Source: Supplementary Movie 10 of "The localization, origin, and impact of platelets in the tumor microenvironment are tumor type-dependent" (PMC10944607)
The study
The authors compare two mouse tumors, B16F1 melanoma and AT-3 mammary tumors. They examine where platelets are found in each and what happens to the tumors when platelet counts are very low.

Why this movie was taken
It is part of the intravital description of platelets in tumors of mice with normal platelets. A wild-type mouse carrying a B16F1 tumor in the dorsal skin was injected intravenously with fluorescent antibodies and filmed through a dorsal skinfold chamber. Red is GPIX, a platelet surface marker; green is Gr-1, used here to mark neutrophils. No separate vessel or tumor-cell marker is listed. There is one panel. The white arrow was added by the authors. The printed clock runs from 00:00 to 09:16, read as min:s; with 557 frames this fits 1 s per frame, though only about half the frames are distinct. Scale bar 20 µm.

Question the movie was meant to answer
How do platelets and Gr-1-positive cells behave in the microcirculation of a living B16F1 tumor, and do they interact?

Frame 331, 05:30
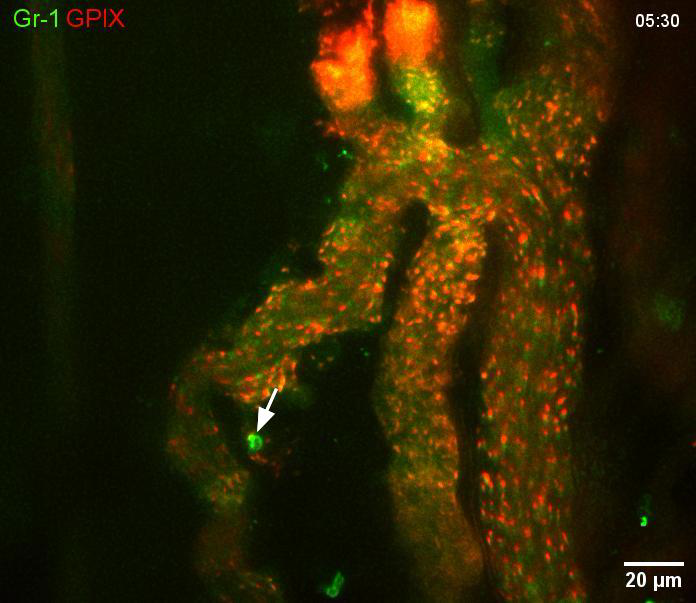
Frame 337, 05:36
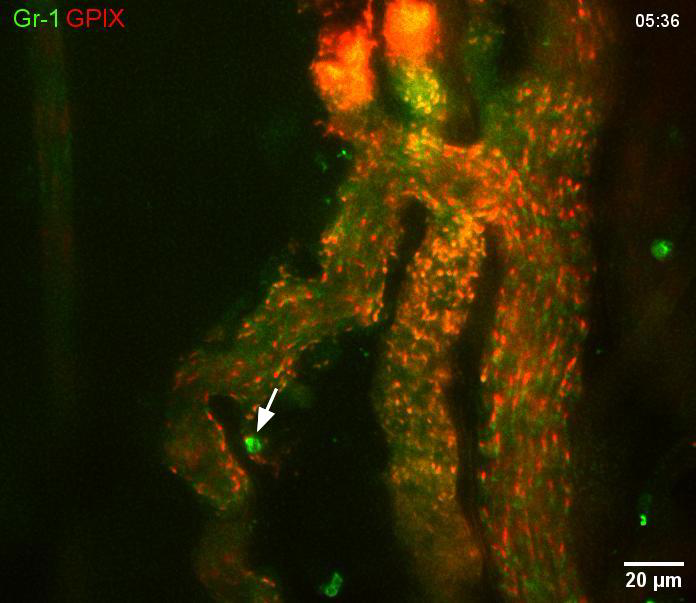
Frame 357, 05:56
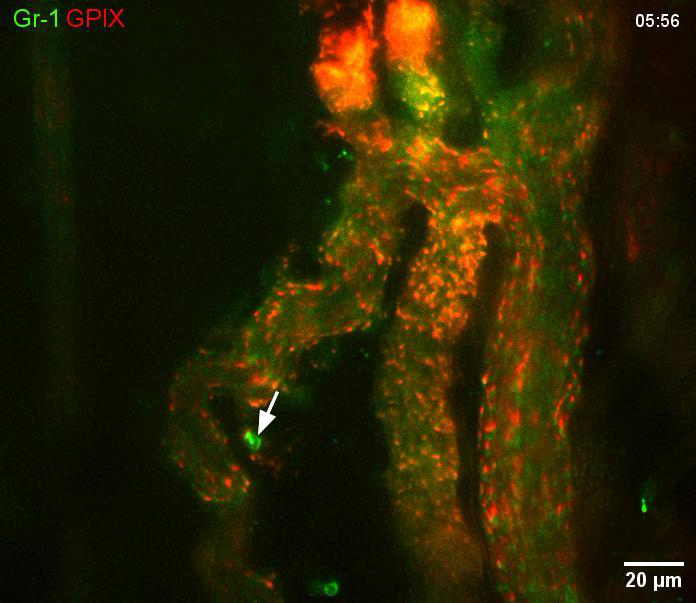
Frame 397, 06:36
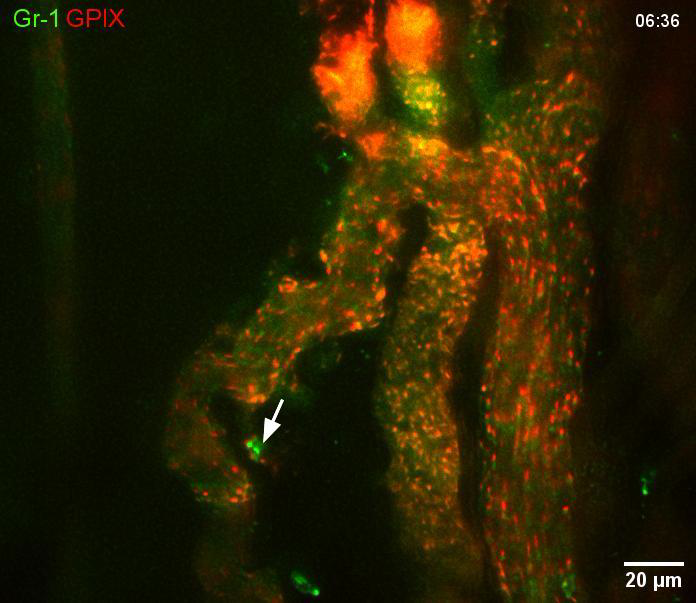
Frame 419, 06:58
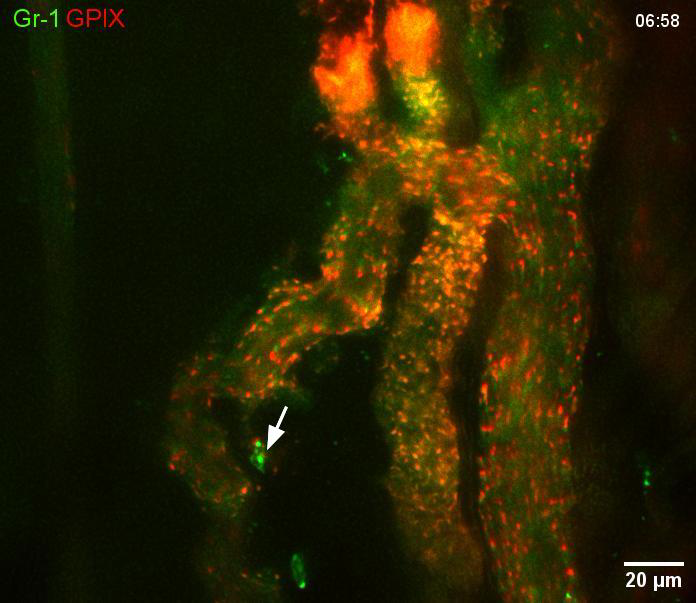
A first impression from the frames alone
Two tissue Gr-1-positive cells converge after about 05:30, and the lower one makes a U-turn. Seen: for about five minutes the lower cell creeps away from the junction while the arrowed cell only reshapes. The arrowed cell then starts to travel, around the time a GPIX patch appears on it. The lower cell rounds up, moves sideways toward the side branch, then turns back toward the junction and the arrowed cell. Rough distances from the contact sheets fall from about 50 µm at 05:30 to about 33 µm at 07:36 and about 26 µm at 09:16. The notes follow each cell alone and do not report this. Established: neutrophils in tissue can recruit each other with relayed attractants such as LTB4. Inference: a shared cue, cell-to-cell signalling, or a signal from the platelet-bearing cell could cause it. Two cells confined in a narrow tissue wedge could also converge by chance.

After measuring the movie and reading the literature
Two neutrophils approach; mutual attraction not shown
In one living mouse melanoma, two neutrophil-like cells moved from about 60 to 27 µm apart after one of them turned back, but with a single pair in a flat view, and with the second cell turning aside before arriving, the movie cannot show that they attracted each other.

The cause of this approach cannot be tested here: there is one pair, one plane, no vessel marker and no blockade, and the paper's other Gr-1 movies last only 5 and 20 s.

The approach itself is real. After removing tissue drift with static specks, the centres of the two Gr-1-positive cells separate from 49 to about 60 µm over five minutes and then close to 27 µm, with about 20 µm left between edges. The lower cell's U-turn is also real: its bright tail end changes sides as it re-polarises, swings left and runs back up.

Is it attraction? In favour, random rotation of the tracks reproduces the closing in only 0.3-0.7% of trials, and for about a minute the lower cell heads within 25° of its neighbour. The two pairs involving a third, distant cell show nothing unusual (p=0.28 and 0.50). But this pair was chosen because it converged, and rotation ignores anatomy. Against, the lower cell stops closing at about 07:36 and veers about 80° off the line; nearly all of the last approach comes from the arrowed cell. They never meet.

The arrowed cell passes through a GPIX-positive zone about 6-8 µm wide that existed before it entered. It is separated from the side branch by a dark gap, so it is not spill-over. However, paths rotated by up to 40° cross equally red tissue, and the end of the path has little red, so following a defined track is not shown. The authors' Fig. 3 calls this cell a platelet-neutrophil complex adhering to tumor vessels, which fits a fine vessel or sprout but is not proved here. The proposed trigger, arrival of a platelet patch, fails: red was beside the cell minutes earlier.

All three trackable cells move faster in the later part, soon after a bright round Gr-1 cell disappears from the side branch, but in different directions.

I favour coincidence of separately guided cells (60%), over a shared activating event (18%), attraction (17%) and artefact (5%). The paper reports migrating neutrophils with platelets; in the passages read it does not mention the second cell or any tracks. The nearest paper opened describes neutrophils converging on a rounded, stationary pioneer in zebrafish wounds; LTB4 synthesis there is reported mainly in clusters, and a review notes limited motility in tumors. What is left as new is one unrepeated pair, worth testing over many fields in 3D with a vessel marker and LTB4-receptor or CXCR2 blockade.

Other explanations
1. Shared field-wide cue or release of inhibition (18%). For: 3 of 3 trackable Gr-1 cells move faster after about frame 301-391, and a bright round Gr-1 cell on the side branch disappears between frames 289 and 293 (box mean 134 to 50). Against: directions differ (frames 381-457: A 6.5 µm down, L 9.9 µm up, third cell 15.2 µm up), and the third cell already moved 3-7 µm/min earlier.

2. Cell-to-cell attraction, e.g. LTB4 relay or a signal from the platelet-bearing cell (17%). For: in frames 381-456 L heads within a median 25° of A and A within 16° of L. L's closing toward A's frame-301 position has rotation p=0.0025, A's toward L 0.08, so any attraction is better supported for L toward A. The two pairs with the third cell do not show it: A-third closes 21.4 µm (p=0.28), L-third separates by 9.4 µm (p=0.50), so the effect is particular to this pair. Against: L veers away, no contact, no cluster.

3. Artefact: drift, focus, tracking, clipping or depth (5%). Drift is corrected. Fine-detail energy stays at 1.9-2.1 with no step. Clipping is minor (lowest pixel y=599 of 603). Depth is not measured: a fluorescence macroscope and sCMOS camera are described and no z-stack, so true separation may be larger.

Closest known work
Nearest opened: PMC8298094 (zebrafish wound). One rounded, non-motile pioneer neutrophil becomes the focus and others migrate to it, shown by distance-to-pioneer plots. Same: approach of one neutrophil to another measured as distance. Differs: wound, many cells, stationary pioneer, a cluster forms; here one pair, both move, none forms. What is left as new is a single unrepeated pair in a B16F1 tumor, one cell carrying platelets.

PMC7372224 (opened; zebrafish): LTB4 synthesis is activated preferentially in clustering neutrophils at the wound core rather than in individual migrating cells, which argues against relay here.

PMC11493610 (opened; review): limited intratumour neutrophil motility in LLC, slower inside than around MOPC tumors, no dynamic swarms in LLC even after S. aureus bioparticles. No pairwise approach in the passages read.

PMC12083915 (title and reference list only; not opened): platelet-derived LTB4 in neutrophil recruitment.

PMC3879961 (mouse swarming) could not be opened.

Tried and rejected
Drift or shear as cause: four specks agree. Focus step: none. Repeated frames: no identical neighbours. Whole-image registration was unreliable because of flow, so specks were used. Patch arrival as trigger: red is on A earlier. My own first claim that A follows a defined GPIX track was narrowed: shifts support a local red zone, rotations within 40° do not support alignment. The masked white arrow can shift A's centroid by a few pixels, small beside 32 µm. Repeat in Movies 4 and 7: too short.

